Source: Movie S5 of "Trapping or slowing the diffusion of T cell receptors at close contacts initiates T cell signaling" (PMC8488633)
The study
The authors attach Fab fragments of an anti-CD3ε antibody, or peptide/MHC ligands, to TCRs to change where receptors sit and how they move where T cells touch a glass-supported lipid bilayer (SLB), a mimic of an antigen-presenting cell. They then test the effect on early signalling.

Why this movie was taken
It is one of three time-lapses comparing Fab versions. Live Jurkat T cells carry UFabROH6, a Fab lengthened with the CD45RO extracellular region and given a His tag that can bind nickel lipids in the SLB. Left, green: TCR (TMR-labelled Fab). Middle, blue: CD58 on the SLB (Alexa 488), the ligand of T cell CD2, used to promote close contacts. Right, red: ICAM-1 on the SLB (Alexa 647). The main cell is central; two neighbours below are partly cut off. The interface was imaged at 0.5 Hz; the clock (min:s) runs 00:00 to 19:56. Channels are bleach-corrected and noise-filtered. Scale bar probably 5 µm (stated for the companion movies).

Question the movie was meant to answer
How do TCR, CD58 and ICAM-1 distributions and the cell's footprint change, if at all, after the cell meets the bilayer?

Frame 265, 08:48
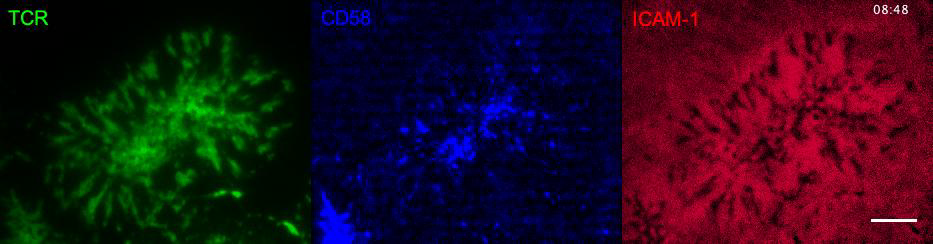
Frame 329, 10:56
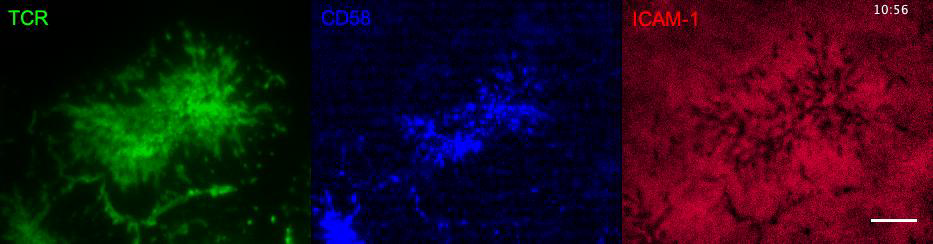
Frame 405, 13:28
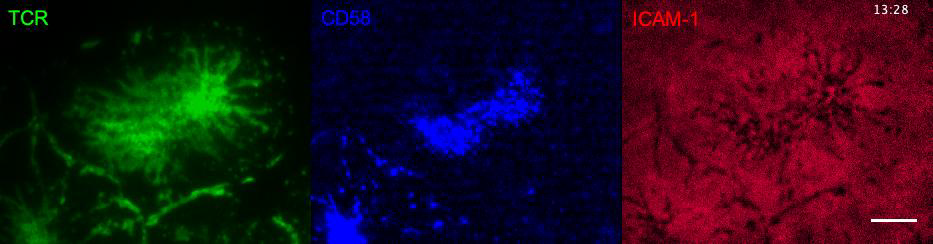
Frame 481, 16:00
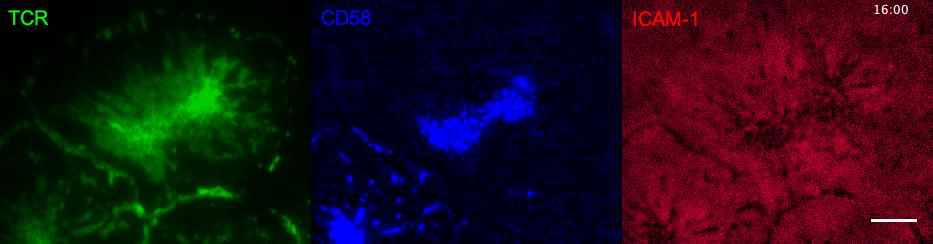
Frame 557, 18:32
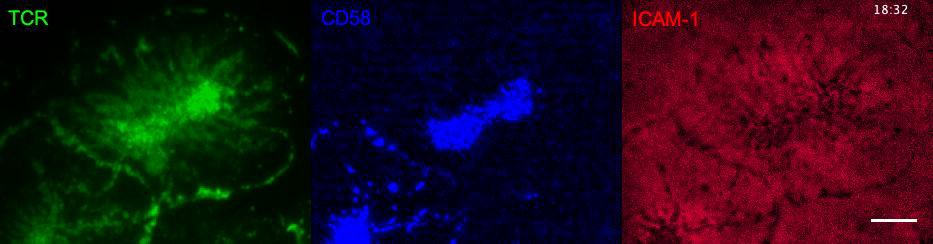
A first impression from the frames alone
Border contacts are TCR-rich and ICAM-1-poor but mostly lack CD58. Seen: from about 09:40 one of the brightest thin TCR lines in the field runs along the lower border with a clear matching ICAM-1 gap. Over most of its length CD58 shows only sparse puncta, including one that stays near the line's bright end for minutes. In the core, TCR and ICAM-1 gaps go with strong CD58. Known: CD2-CD58 needs a narrow gap and available CD2. Inference: anchored TCRs can exclude ICAM-1 without a cleft that captures CD58, or CD2 is scarce there. This is a third contact type, and it limits the notes' conclusion that TCR and CD58 are enriched together.

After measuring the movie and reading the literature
Tethered receptors can form edge contacts lacking CD58
In one of two well-measured T cells whose receptors can be tethered to the artificial membrane, strips at the cell edge gather receptors and lack ICAM-1 but gather little CD58, while a neighbouring cell with the same treatment fills its strips with CD58.

Missing tests first: no movie here shows membrane height, CD2 or CD45, and no second UFabROH6 movie has ICAM-1. The cause is therefore untested.

What is seen. Along the main cell's lower right flank, in 15 traced frames, TCR rises to 112 grey levels from about 30 and ICAM-1 falls to 71 from about 125, while CD58 rises only from 31 to 56. CD58 is weak rather than absent: it beats shifted control paths in every frame, and is concentrated at the junction and the bright right end. The first reader's 'border contact' class does not hold. The border with the left neighbour has dimmer TCR, a similar ICAM-1 gap and much more CD58, while the main cell's free upper and right rim is CD58-poor without a neighbour: 61-82% of TCR-positive ICAM-1-gap pixels lack clear CD58. With zones defined by TCR alone, the share is 46-77% at the periphery and 0-3% in the core from frame 291.

Count. This is clear in 1 of 2 well-measured UFabROH6 cells. The left neighbour, on the same bilayer with the same Fab, is CD58-rich outside its core (0-21% lacking CD58), and the cut-off lower right neighbour varies from 20 to 99% on few pixels. The left neighbour was itself 43% CD58-poor at frame 188 and filled in later.

Comparison between Fabs. With untethered UFab or UFabRO, at most 2% of such pixels lack CD58 from frame 291, against 29-34% in S5. Medians hold over 27 threshold settings, though extremes touch. It is one main cell per movie, and the S6 and S7 cells spread less, so tethering and activation are confounded.

Reading. I infer that tethered receptors can hold edge membrane and displace ICAM-1 without CD58, and that CD2 supply, differing by place, time or cell, decides whether CD58 joins. A wide gap remains possible: the linker is a CD45RO ectodomain and wide engager contacts repel CD2-CD58. But mixed TCR-CD58 contacts in the core and left neighbour speak against height as a fixed consequence of the tether.

The paper equates CD58 accumulation with close contact, supported by CD58 zones lacking CD45. Its S5 legend mentions the outline in TCR and ICAM-1, and Fig. 2A shows TCR beyond CD58, so the pattern is partly visible there but not analysed in what I read. The finding narrows 'TCR and CD58 gather together' for one cell; it does not overturn it.

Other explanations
(1) The tether sets a gap too wide for CD2-CD58. FOR: CD45RO linker; wide engagers repel CD2-CD58. AGAINST: same receptors mix with CD58 in the core and throughout the left neighbour's strips. About 20% as the main cause.
(2) Spreading/activation state: ruffling edges of activated cells bring TCR and squeeze out ICAM-1 whatever the Fab. FOR: only S5 shows a strong lamellipodial ring. AGAINST: strips persist for minutes as static lines. About 25%; needs an activated cell with an untethered Fab.
(3) Detection limit. Real weak CD58 is present, so 'absent' is too strong; but the left border and left neighbour are detected in the same frames. About 5% for the contrast itself.
(4) Crowding or nickel competition. CD58 is His-tagged too and is not depleted below background where ICAM-1 is; black level unknown. About 10% contribution.
(5) Membrane overlap at colliding edges. The free upper/right rim shows it too. Under 5%.
(6) Energy transfer or channel shift. Core and left neighbour show both signals; shift about 1 px. Under 3%.

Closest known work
Nearest: PMC12146755 (passages read). Bispecific engagers with 18-19 nm spacing repelled CD2-CD58 in vesicle-bilayer contacts and still excluded quantum dots under T cells, less than short formats. Same: a TCR link can form a contact without CD2-CD58. Left as new: an ICAM-1-poor, CD58-poor strip and a CD58-rich core within one live cell; height not shown here.
PMC8511163 (passages read): Fab-DNA tethers allowing 14-50 nm; short ones described as excluding ICAM-1:LFA-1; no CD58 in the passages returned.
PMC5900011 (passages read): elongated His-tagged anti-CD3 triggers Jurkat cells with less CD45 segregation; bilayer CD58 not seen in the passages.
PMC7859345 (passages read): nickel lipids alone bind and trigger Jurkat cells; a caveat.
PMC7611174 (CD2 corolla): unavailable; known only as cited in PMC12146755, where CD2-CD58 microdomains form a rim corolla. Rim placement there contrasts with the main cell here.

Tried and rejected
Shifted control paths: -10 to +3, so weak border CD58 is real. 'Border contact' as a class: rejected. 'All tethered cells': not supported, left neighbour CD58-rich. First core mask used CD58 and was partly circular; replaced by TCR-only zones, which kept the contrast. In those zones early contrast is smaller: at frame 188 the CD58-poor share is 0.41 in the periphery and 0.16 in the core, and at that frame the left neighbour was 0.43, falling to 0.12 at 223 and 0-0.08 from 291, so CD58 can fill in with time. CD58 offset at borders, 0-1.9 px: not used. First gap composition was noisy, replaced. S6 frame 52 (0.83) and S7 frames 52-103 (0.86-1.00) look CD58-poor but come at or before first contact. S4 cannot test ICAM-1. Two scripts failed or stopped part-way.

